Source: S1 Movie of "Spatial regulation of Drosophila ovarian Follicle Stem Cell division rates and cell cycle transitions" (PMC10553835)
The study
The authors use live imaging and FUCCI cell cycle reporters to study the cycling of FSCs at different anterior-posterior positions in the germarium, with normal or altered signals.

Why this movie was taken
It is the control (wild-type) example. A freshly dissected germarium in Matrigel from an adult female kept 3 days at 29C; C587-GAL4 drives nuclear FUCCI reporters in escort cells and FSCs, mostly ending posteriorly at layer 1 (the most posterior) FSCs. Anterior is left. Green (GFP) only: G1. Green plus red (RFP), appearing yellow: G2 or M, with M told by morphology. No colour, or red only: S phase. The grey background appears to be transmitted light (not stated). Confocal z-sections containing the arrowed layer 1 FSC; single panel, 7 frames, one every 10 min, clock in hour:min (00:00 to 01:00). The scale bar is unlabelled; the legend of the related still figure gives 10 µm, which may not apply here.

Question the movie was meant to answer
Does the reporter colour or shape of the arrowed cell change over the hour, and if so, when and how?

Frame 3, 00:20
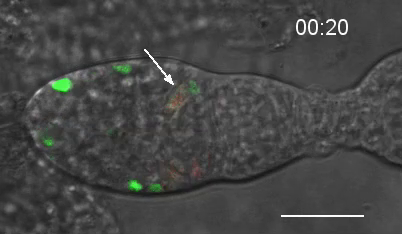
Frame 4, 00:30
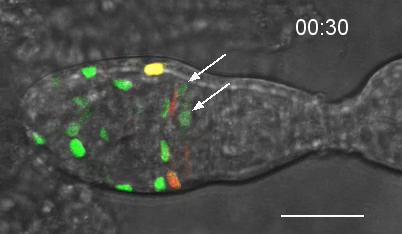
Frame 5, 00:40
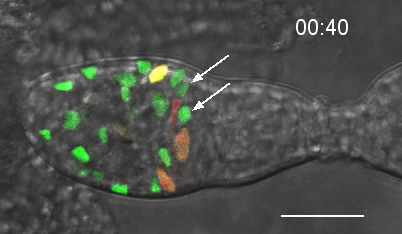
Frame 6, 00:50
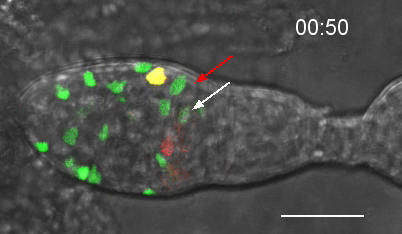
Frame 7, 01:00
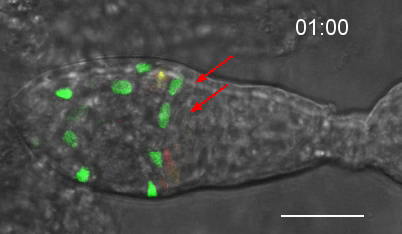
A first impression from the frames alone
Layer 1 FSC daughters may pass through G1 in well under an hour. Seen: a nucleus with both reporters (00:00-00:10) is followed by a faint two-reporter patch (00:20), two marked GFP-only nuclei (00:30), brighter compact GFP-only nuclei (00:40), weakened GFP in the lower one (00:50), and no reporter at either marked site (01:00). Two G1 nuclei just anterior keep their GFP at 01:00. Known: CRL4-Cdt2 destroys the E2F1 fragment in S phase, so early S cells can lack both reporters. Inference: G1 lasted roughly 10-40 minutes, so some S-phase trigger may be inherited from the mother, for example Cyclin E activity that was never fully reset. The main weakness is that a cell without reporter looks the same as a cell out of focus, and other G1 nuclei also leave the section.

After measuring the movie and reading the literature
Stem-cell daughters may lose G1 marker within 40 minutes
In one fly ovary stem-cell division, one of two marked daughters clearly loses its G1 (pre-DNA-copying) signal from view within about 40 minutes and the other may; the authors already published this event, and the movie cannot by itself show that DNA copying began or why.

The tests that would settle this claim (full z-stack, constitutive nuclear marker, replication marker) are unavailable, and the control I could run is mixed. The sample is one division, two marked nuclei and one movie, and the event is already published.

A layer 1 follicle stem cell with both reporters becomes dim and diffuse at 00:20; two green-only nuclei are arrowed at 00:30-00:40, and both sites are empty by 01:00. The Fig 4A legend describes this cell and calls the losses entry into S phase.

Loss is clear for one of two daughters in the displayed planes. The lower one's green signal runs 43, 121, 34, 0.8, while an adjacent G1 nucleus stays at 77-83 from 00:40, so bleaching is excluded. But vanishing is not specific. From 00:40 to 01:00, 5-8 of 14 anterior green-only nuclei, mostly escort cells by position and so not expected in S phase, also find no match, depending on search radius. In the posterior region only 1-3 of 8 are unmatched, and at the widest radius the one is the lower daughter. Two of 13 other nuclei dim as strongly in one step. Fig 4A, with more nuclei than the movie, still lacks green at both arrow tips, though by eye it also loses nuclei by 01:00 and has a faint nucleus close behind the lower tip.

The upper daughter is doubtful. A green-only nucleus is already nearby at 00:10-00:20, before division is complete. At 00:40 the marked nucleus touches another, and at 00:50 a single one lies between their positions. Their summed signals match, but such sums vary too much elsewhere to prove overlap.

If both identities hold, visible G1 lasted 10-30 and 20-40 minutes. That is ordinary: the paper's layer 1 mean is 81 minutes from 20 transitions, its authors say same-movie G1 entry and exit was common, and with exponential durations (my assumption) 31% would be 30 minutes or less.

Whether colourless means S phase was debated in review. Germline stem cells, the nearest other published case, go colourless by 40 minutes after mitosis and many were assigned to G1. In follicle stem cells, colourless plus red-only fractions match EdU, and Fig 1 shows colourless EdU-positive cells, but not every colourless cell was checked.

Inherited Cyclin E activity is untested. Excess Cyclin E shortens G1 to 24 minutes, and mammalian cells can inherit commitment through Rb; neither shows inheritance here. The other FUCCI movie cannot test it.

Nothing observed is left as new.

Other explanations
1. Section or focus loss. For: 5-8 of 14 anterior green-only nuclei unmatched over the same interval, and 2 of 13 others dim as strongly in one step. Against: only 1-3 of 8 in the posterior region, and Fig 4A's fuller view lacks GFP at both tips. A faint green nucleus just posterior to the lower red arrow at 01:00 in Fig 4A falls, by my approximate scaling, about 4 px from the spot at (200,110) seen together with the daughter at 00:50; more likely that neighbour, but not excluded as the daughter. About 30% for the lower one.

2. Upper daughter misidentified or overlapped. For: GFP-only posterior nucleus present at 00:10-00:20; touching nuclei at 00:40 become one at 00:50. Against: the authors had the full stack; conserved sum is weak evidence. About 35%.

3. Colourless late G1, not S. For: Villa-Fombuena 2021 assigns many colourless germline stem cells to G1. Against: FSC colourless plus RFP-only fraction matches EdU fraction; Fig 1 shows three of three highlighted S-phase FSCs colourless and EdU-positive. No EdU plus DAPI test of every colourless cell was possible. About 20-25%.

4. Bleaching or display scaling: rejected; an adjacent G1 nucleus stays bright.

5. Cyclin E activity inherited from the mother: untested. Excess CycE cuts layer 1 G1 to 24 min, showing sufficiency to shorten G1, not inheritance. About 5%.

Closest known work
PMC10553835 (source, opened): same cell, event and reading. It does not spell out 10-40 min for the pair or propose inheritance. Nothing observed here is left as new; only the untested inheritance idea.

PMC8489027 (Villa-Fombuena 2021, opened): nearest other paper. Fly-FUCCI in germline stem cells of the same organ: GFP only at 20 min after mitosis, colourless by 40 min; G1 shorter than G2. Differs in cell type and in assigning many colourless cells to G1.

PMC7736809 (review, opened at passages): mammalian daughters mostly inherit hyperphosphorylated Rb from the mother. Same kind of idea, different organism and molecule.

PMC13291918 (opened at passages): says a weak cycE allele slows adult FSC division, citing earlier work; no test of G1 length or inheritance.

PMC3420931 (search result only, not opened): S-phase-coupled E2f1 destruction.

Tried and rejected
- My first 12 px matching radius overstated loss (32-42% per late step); one-to-one matching and radii of 16 and 20 px were added.
- The conserved GFP sum as evidence of overlap: downgraded, because sums of other nuclei vary widely.
- Bleaching: rejected.
- Drift: whole-image correlation between consecutive frames is only 0.50-0.69 and stalk-window shifts were unreliable, so local positions were used.
- Segmentation merged touching nuclei and arrows, so peaks and discs were used.
- S2 as a positive control for G1 to S: not usable, daughters stay green.
- Searches for FSC Cyclin E inheritance: no test found.

